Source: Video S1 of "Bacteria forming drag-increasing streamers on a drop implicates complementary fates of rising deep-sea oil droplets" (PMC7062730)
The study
The authors hold a single crude oil micro-droplet still in a microfluidic channel (100 µm high, PDMS and glass with a coating that repels oil) and pump liquid past it, imitating a droplet rising through seawater. They then add bacteria, here the hydrocarbon degrader Pseudomonas sp. (strain P62), and study how bacteria and drop interact and what this does to the flow.

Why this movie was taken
It is a check of the set-up. It shows the drop of the Pseudomonas experiment (about 175 µm across) just after the pinning step, in which the drop is left to attach to the top and bottom channel walls. By the protocol, bacteria are added only later, but the caption does not say what the liquid contains here. Single panel, transmitted light, 20x objective (probably differential interference contrast), no fluorescent marker. The large dark disc is the drop. Flow is from top to bottom. Scale bar 100 µm. Frame interval, focal plane and flow speed are not stated for this movie.

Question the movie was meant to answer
Once the drop is in place, does it stay there under flow, and how does its oil-water surface behave?

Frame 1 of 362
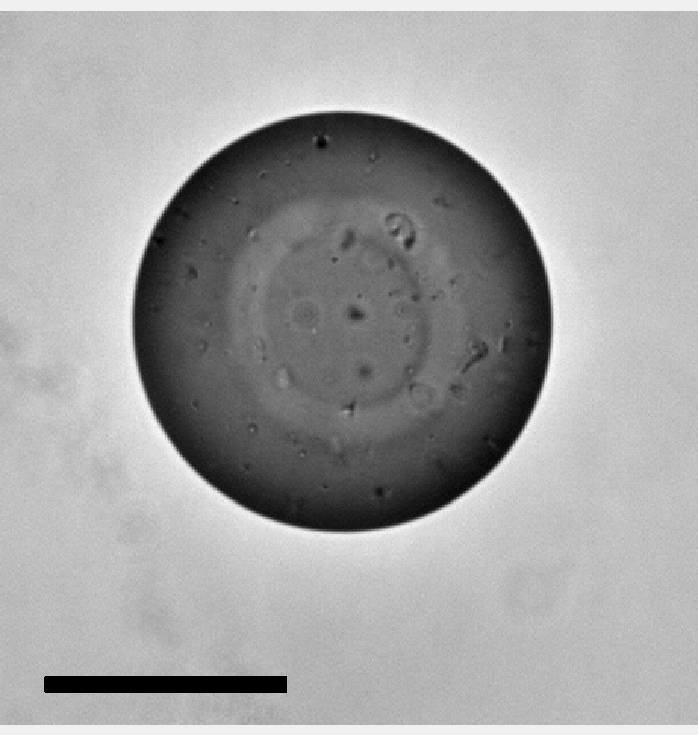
The system is a crude oil micro-droplet held against moving water, standing in for a drop rising through the sea. In the ocean, water sliding past drives the drop's surface rearward and stirs the oil inside, unless surface-active molecules (in crude, asphaltenes and resins) stiffen that surface. Hydrocarbon degraders such as Pseudomonas feed at this interface. In other work they attach there, and some release surfactants or build films of cells and polymer that change its mechanics. Before that can be tested, the bare drop must be shown to hold still, and its surface behaviour known.

At about 175 µm across in a 100 µm channel, the drop has to be squeezed between glass and PDMS. The faint inner rings, about 65 and 100 µm across, are probably the edges of its wall contacts, close to the roughly 75 µm expected for a flattened drop with rounded sides. Its outline is smooth and nearly circular, so interfacial tension dominates over any pull from the flow. Specks and small inclusions lie over the drop; they could be in the oil, on its surface or on the walls, and movement should separate these. No bacteria, film or trailing thread is recognisable, though single cells could be missed here. One frame cannot show whether the surface is moving.

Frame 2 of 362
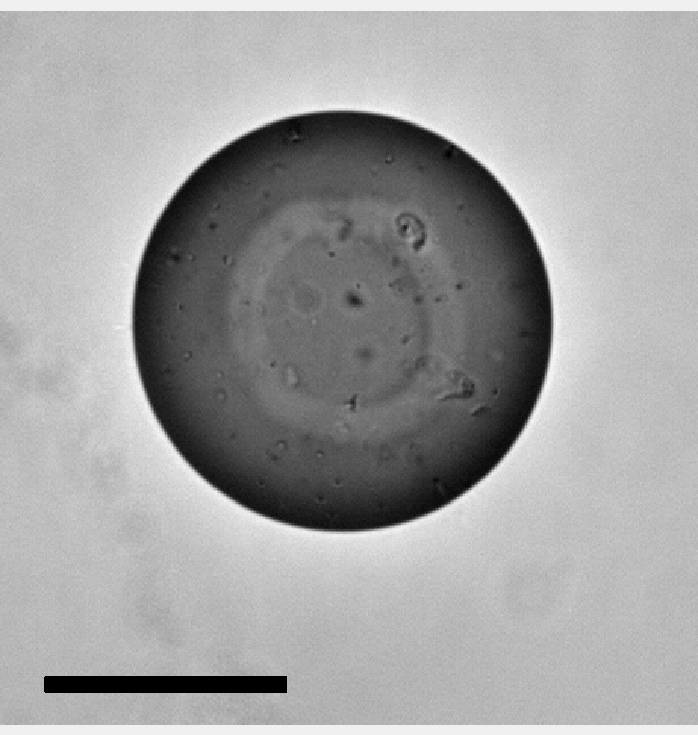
The drop stays held while the liquid in it circulates. Its outline and faint inner rings have not shifted, as expected if the wall contacts are pinned, yet many inclusions have moved, so these are not stuck to glass or PDMS. The distinctive ones form an organised pattern: two dark specks and a pale ring near the midline have gone about 5–7 µm upstream, while the elongated inclusion on one flank has gone about 13 µm downstream and turned. Smaller specks seem to spread from the upstream pole and converge toward the rear, though some could be mismatched.

This is the loop expected when passing water drags the interface rearward and the oil returns through the middle. The surface is therefore probably mobile, not stiffened into a rigid skin by asphaltenes or resins. Swimming bacteria would not produce such a coordinated pattern. Without a frame interval, no speed can be given, and one step cannot show whether the circulation persists.

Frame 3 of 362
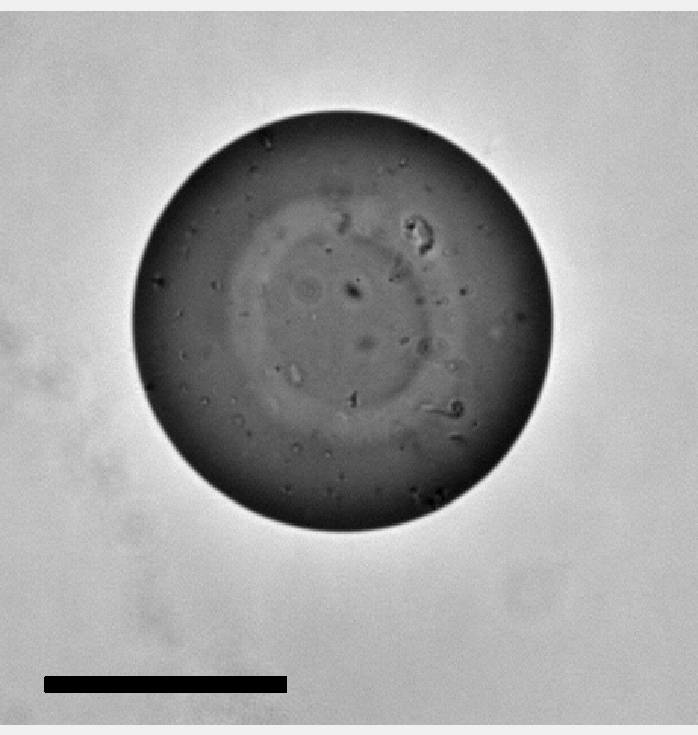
The circulation persists through a second interval, so it was not a brief jolt, and the drop's outline and contact rings stay where they were. The oil in the middle still moves upstream: the two dark specks and the pale ring advance about 4 µm. Nearer the rim, inclusions travel farther and downstream, by roughly 10–16 µm. Near the upstream pole, specks separate toward the two flanks, and on the rear flanks they turn in toward the midline.

Several specks between these streams, near the edge of the inner ring, hardly move. They probably lie near the quiet centre of a recirculating lobe, although drag from a nearby wall contact would also slow them. The greater rim displacement fits passing water pulling the interface along, with return flow through the oil. The tailed inclusion is again carried rearward and reoriented, probably tumbling in shear. Some specks gather near the rear, but moving material could merely be passing through, so this is not yet evidence of a stagnant, stiffened cap.

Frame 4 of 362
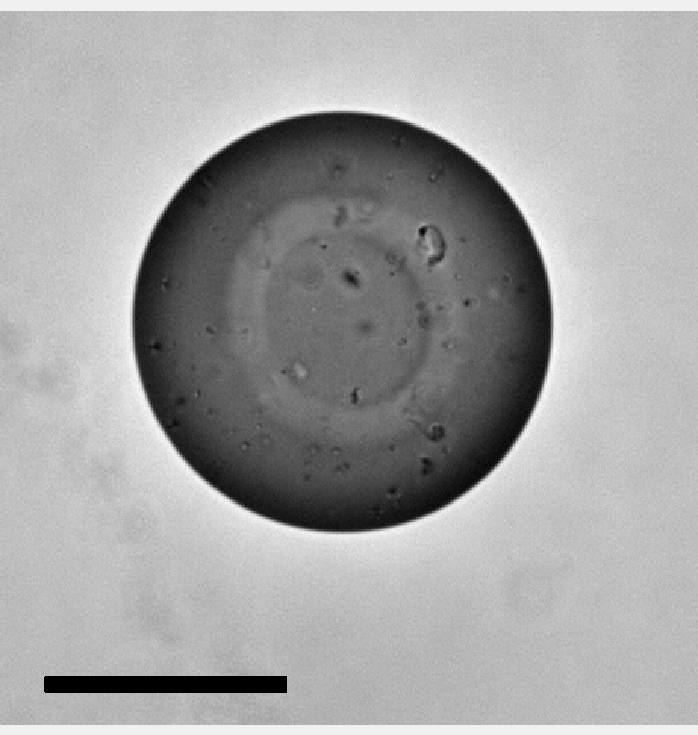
The drop keeps circulating around an unmoved outline, and the rear now looks like part of the loop rather than a trap. The dark clump that sat near the rear rim has gone, and similar specks lie closer to the midline. Others just inside the rear pole have probably shifted upstream, though small specks are hard to match. This weakens the idea of a stiffened rear cap and favours an interface that still delivers material into the return stream.

The central specks again advance about 5–6 µm upstream, while the tailed inclusion travels about 12 µm rearward and inward, its tail swinging round. The large crescent-shaped inclusion on the upstream shoulder drifts about 5 µm outward and downstream, as expected where return flow turns into the surface stream. At the inner ring, one speck barely moves beside a smudge that probably rises about 10 µm; they may lie at different depths. The pale ring fades as it advances, so it is probably changing depth too, making the circulation three-dimensional.

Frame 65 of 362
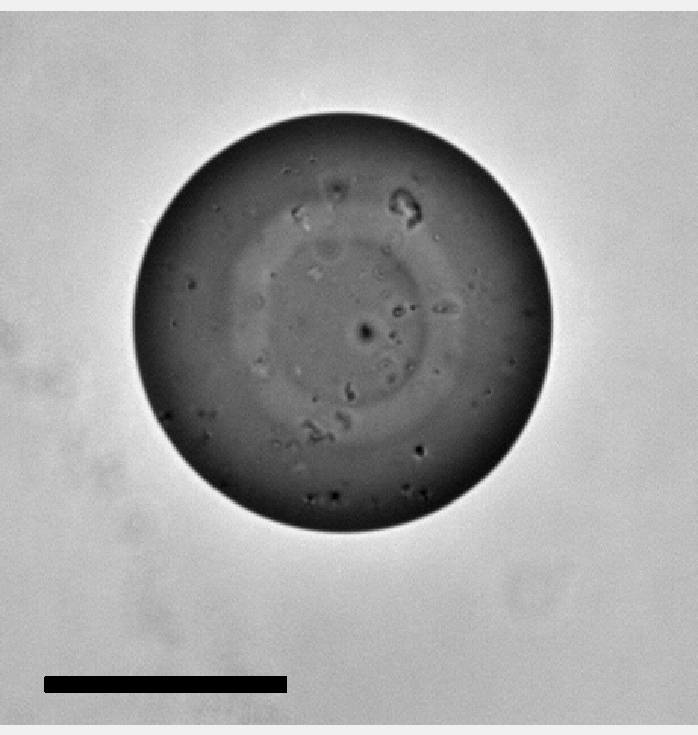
The drop is in a steady state: its wall contacts hold while the oil inside keeps turning over. The crescent-shaped inclusion has made about two laps since the start, roughly 30 frames each, and the outline and both inner rings still match the earlier ones to within about a micrometre. Midline oil still climbs upstream, carrying a dark speck about 5 µm per frame, much as at the start.

The rear still looks like a turning point rather than a trap. The specks now inside the rear pole are recent arrivals, since that edge was nearly clear a few frames earlier. On one rear flank, an inclusion curves inward, its steps shrinking from about 21 to 9 µm, probably as it leaves the fast stream near the interface.

The water carries occasional particles. In frames 8 and 35 one crosses behind the drop as a short streak slanted along the closing flow, probably a small particle blurred by its speed; it could be debris or a cell. Nothing is seen to stick. In other work, adsorbed asphaltenes or surfactants can immobilise such a surface; no sign of that, of a film or of a trailing thread builds up here.

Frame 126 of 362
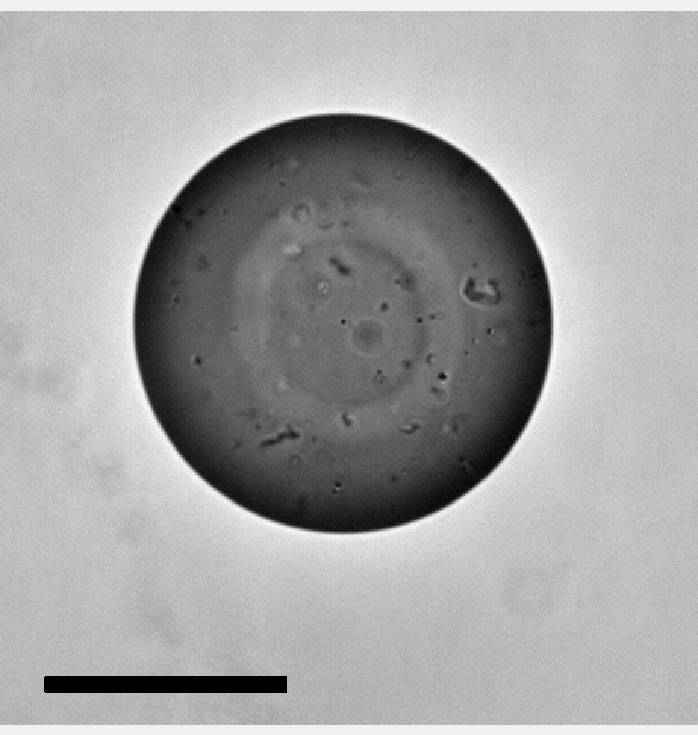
The drop holds the same steady state, while the oil inside still turns over. The outline has moved downstream by only about 0.7 µm since the start, without changing shape. Its surface still yields to the passing water, with no sign of a stiffening skin. The crescent-shaped inclusion, the one seen before, has kept lapping and again rides from the upstream shoulder down the flank in steps of about 9–17 µm, tumbling as it goes. An elongated inclusion on the opposite rear flank swings round and in toward the return stream. Midline inclusions climb only about 2–6 µm per step.

The loop's depth is now clearer. At the inner ring, a blurred inclusion climbs upstream past a sharp speck that creeps downstream, so the two layers move in opposite directions. The return stream therefore varies with height. Drag at the wall contacts could cause that, or the loop's quiet centre could lie at a different radius at each height.

The rear specks seen earlier have cleared, arguing further against a stagnant cap. No film or trailing thread is visible.

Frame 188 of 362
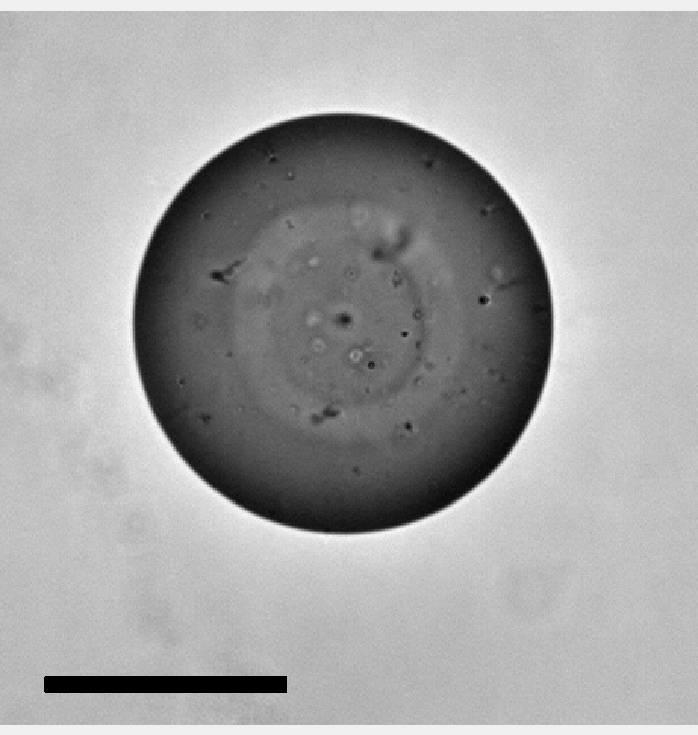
The drop is still held and its oil is still turning over, so the surface has stayed mobile. The outline keeps its shape and width but has crept about 0.9 µm downstream since the start, a little further than at frame 126, and the creep is slowing. At the upstream pole a rising speck turns toward one flank, its steps lengthening from about 7 to 10 µm as the surface stream takes it. A tailed inclusion on that shoulder swings round in shear, moving 10–14 µm per step; a speck on the opposite shoulder keeps pace.

Depth matters as much as position. Near the inner ring a blurred, curved inclusion climbs about 28 µm in three steps, passing a sharp speck that barely moves. It is probably the crescent, which rode down the flank in focus near frame 173, so one object changes depth between its outward and return legs. The loop is thus three-dimensional. The sharp speck may sit near the loop's quiet centre at its own height, or in oil slowed by a wall contact.

Two midline inclusions converge into one dark spot, which could be overlap at different depths or sticking. The rear is nearly clear and no film is recognisable, so there is still no sign of a stiffened cap.

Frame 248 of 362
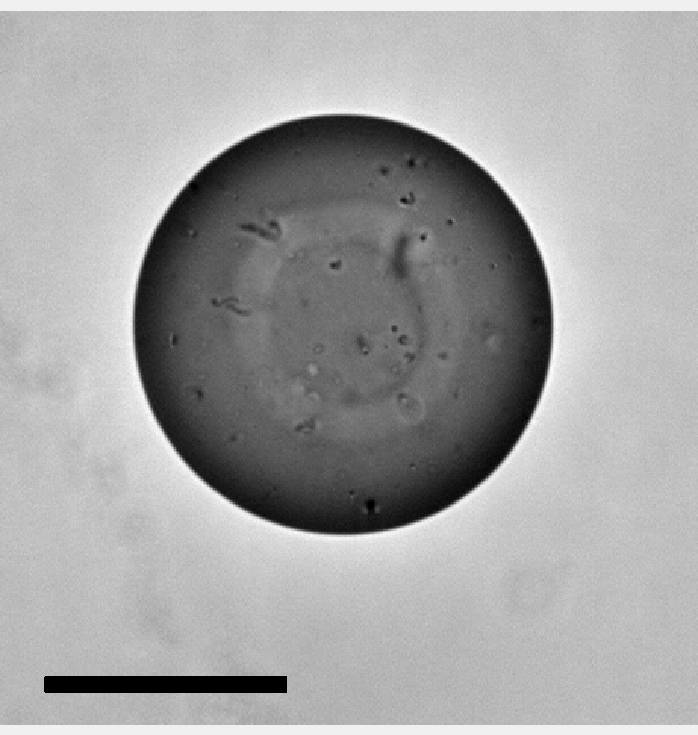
The drop remains in the same circulating state, held in place with an interface that still yields to the passing water. Its outline keeps its shape and has crept about 1 µm downstream since the start. The inner rings have drawn in by roughly 1 µm, and by about 2–3 µm on one upstream flank. That may be a slight retreat of a wall contact, though a slow focus change could contribute.

The loop's three-dimensional path is now plain. The crescent rides down the flank in focus, turns inward at the rear, blurs, and climbs about 37 µm upstream in three steps near the inner ring, while a sharp speck beside it hardly moves. A sharp midline speck gains only about 2 µm per step. The fast return therefore runs at another depth. Sharp inclusions are also swept along near the drop's widest outline, so this focal layer probably lies toward mid-height, and wall drag is not a secure reason for its slow core.

The crescent's laps have shortened to about 20 frames and it passes the flank farther out, so it is probably drifting onto faster paths. A dark clump sweeps along the rear rim to the pole, slows from about 12 to 7 µm per step and starts inward. No film or thread is recognisable.

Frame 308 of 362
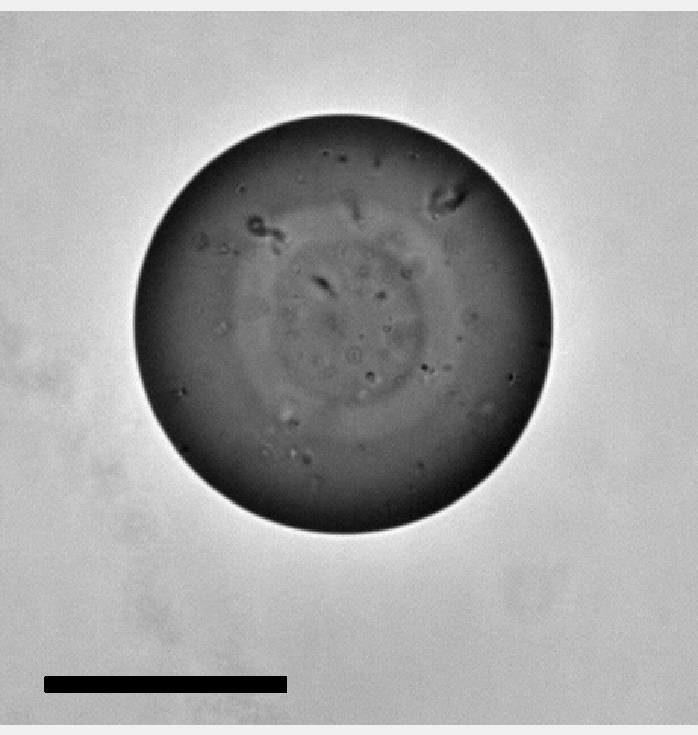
The drop is still held and circulating, and the surface stream now looks faster than most inclusions have suggested. On each flank, one speck close to the rim is carried about 25 µm downstream in the first step, then roughly 27–34 µm as it passes the drop's widest part. That is the profile expected of a mobile interface dragged by passing water. Midline inclusions still climb only about 2–4 µm per step and the overall circulation has not sped up, so the drive has probably not risen; these specks more likely sit nearer the interface. The earlier rim steps of 9–17 µm therefore probably understate the surface motion.

The crescent completes the turn at the upstream shoulder: it rises, moves outward, then heads rearward, speeding up from about 7 to 11 µm per step. It now laps in about 18 frames, having taken about 30 at the start, and swings wider than before. Since the bulk flow is steady, the inclusion has probably migrated outward toward the fast surface stream.

The clump has left the rear pole, which is nearly clear. The outline has crept about 1.1 µm since the start but kept its shape, and no film is recognisable, so there is no sign of a stiffened cap.

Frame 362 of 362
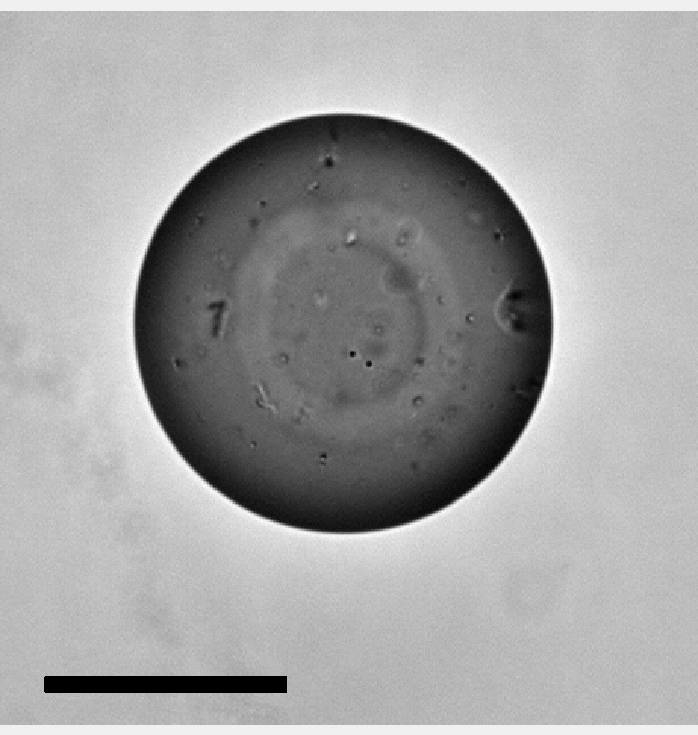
The drop ends the movie still held at its wall contacts, its interface mobile and its oil turning over. It has crept about 1.2 µm downstream in all, with its shape kept. The crescent, now running close to the rim and lapping in about 17–18 frames, rounds the upstream shoulder and is swept about 65 µm along the flank in three steps. A hooked inclusion on the opposite flank travels about 28 µm, rotating. The paired midline specks climb only about 6 µm, while a blurred inclusion at the inner ring climbs about 21 µm at another depth.

For most of these inclusions the middle step is the longest, roughly 1.5 times its neighbours. The oil tends to circulate faster when the drop is pushed farther downstream, so a pulse in the water flow is likelier than uneven frame spacing alone. Step-to-step accelerations therefore need caution; contrasts within one step still hold.

In frames 324–326 a defocused particle, probably the same one, passes the drop at about 130–155 µm per frame. Rim oil at about 30 µm per frame thus moves at roughly a fifth of that speed: mobile, but slower than the water, as expected if the oil is more viscous. The rear pole is nearly clear, with no film or thread, though sparse cells cannot be excluded.

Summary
A crude oil drop, held between glass and PDMS, behaves as a fluid body driven by passing water. The water probably drags the oil-water interface rearward, and the oil returns upstream through the middle. The loop is present in every part of the movie at a steady mean rate, though no frame interval is given. Oil near the rim moves up to about 34 µm per frame (around frame 308); sharp midline specks climb about 2–6 µm. The return is three-dimensional: the crescent rides down the flank in focus, blurs as it turns inward, and climbs at up to 10–13 µm per frame at another depth (frames 190–217, 237–248). The slow midline layer need not lie near a wall.

The outline keeps its shape and its width to within about 0.4 µm, but creeps 1.2 µm downstream, slowing with time, and ripples by about half a micrometre every two to three frames. The contact rings do not ripple, so the drop leans over held contacts. Occasional particles cross the water as short streaks or blurs. None is seen to attach, and no film or thread is recognisable.

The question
Holding is answered, within this movie's unknown duration: the drop stays in place with about 1.2 µm of creep. The rings draw in by about 1 µm, and 2–3 µm on one upstream flank, so a contact may be retreating slightly, or focus drifting. In a sister platform such contacts stayed constant once pinned (PMC6760120).

Surface behaviour is answered well in kind, partly in amount. Sustained circulation and fast rim oil strongly favour a mobile interface over a rigid skin. A defocused particle passes at about 130–155 µm per frame (324–326), so rim oil moves at very roughly a fifth of that. Inclusions trace the oil, not the surface itself, so partial stiffening or a small rear cap cannot be excluded. A comparison from the same study helps: in Video S4, 30 minutes after *Pseudomonas* is added, inclusions in the drop do not move in half a second while water travels about four drop diameters. An immobile surface thus looks quite different from this one.

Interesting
1. Bacteria may switch the surface from mobile to rigid. The oil circulates here and is still in Video S4, and some *Pseudomonas* strains form elastic films on oil (PMC5736630). The contrast is well supported; the cause is a guess, because time and asphaltenes could also stiffen the drop. Time the arrest of inclusions with live cells, killed cells and cell-free medium.

2. The flow pulses. The drop's lean and the oil's circulation rise together, at a shared rhythm. Pulsed pumping is the likely cause, and a sister platform used a peristaltic pump (PMC6760120). This would vary the shear that settling cells feel. Confidence is moderate to good; frame sampling may disguise the true period. Record time-stamped frames and compare with a syringe pump.

3. The crescent migrates outward. It passes the flank about 50 µm from the drop's centre early and over 70 µm at the end, and its laps shorten from about 30 to 17–18 frames while the mean flow is unchanged. Size, softness or density could make it cross streamlines. If such inclusions reach the interface, they could alter where bacteria attach. The drift is well supported; the cause and the inclusion's identity (asphaltene, wax or trapped water) are not. Compare filtered oil, polarised light and water-soluble dyes.

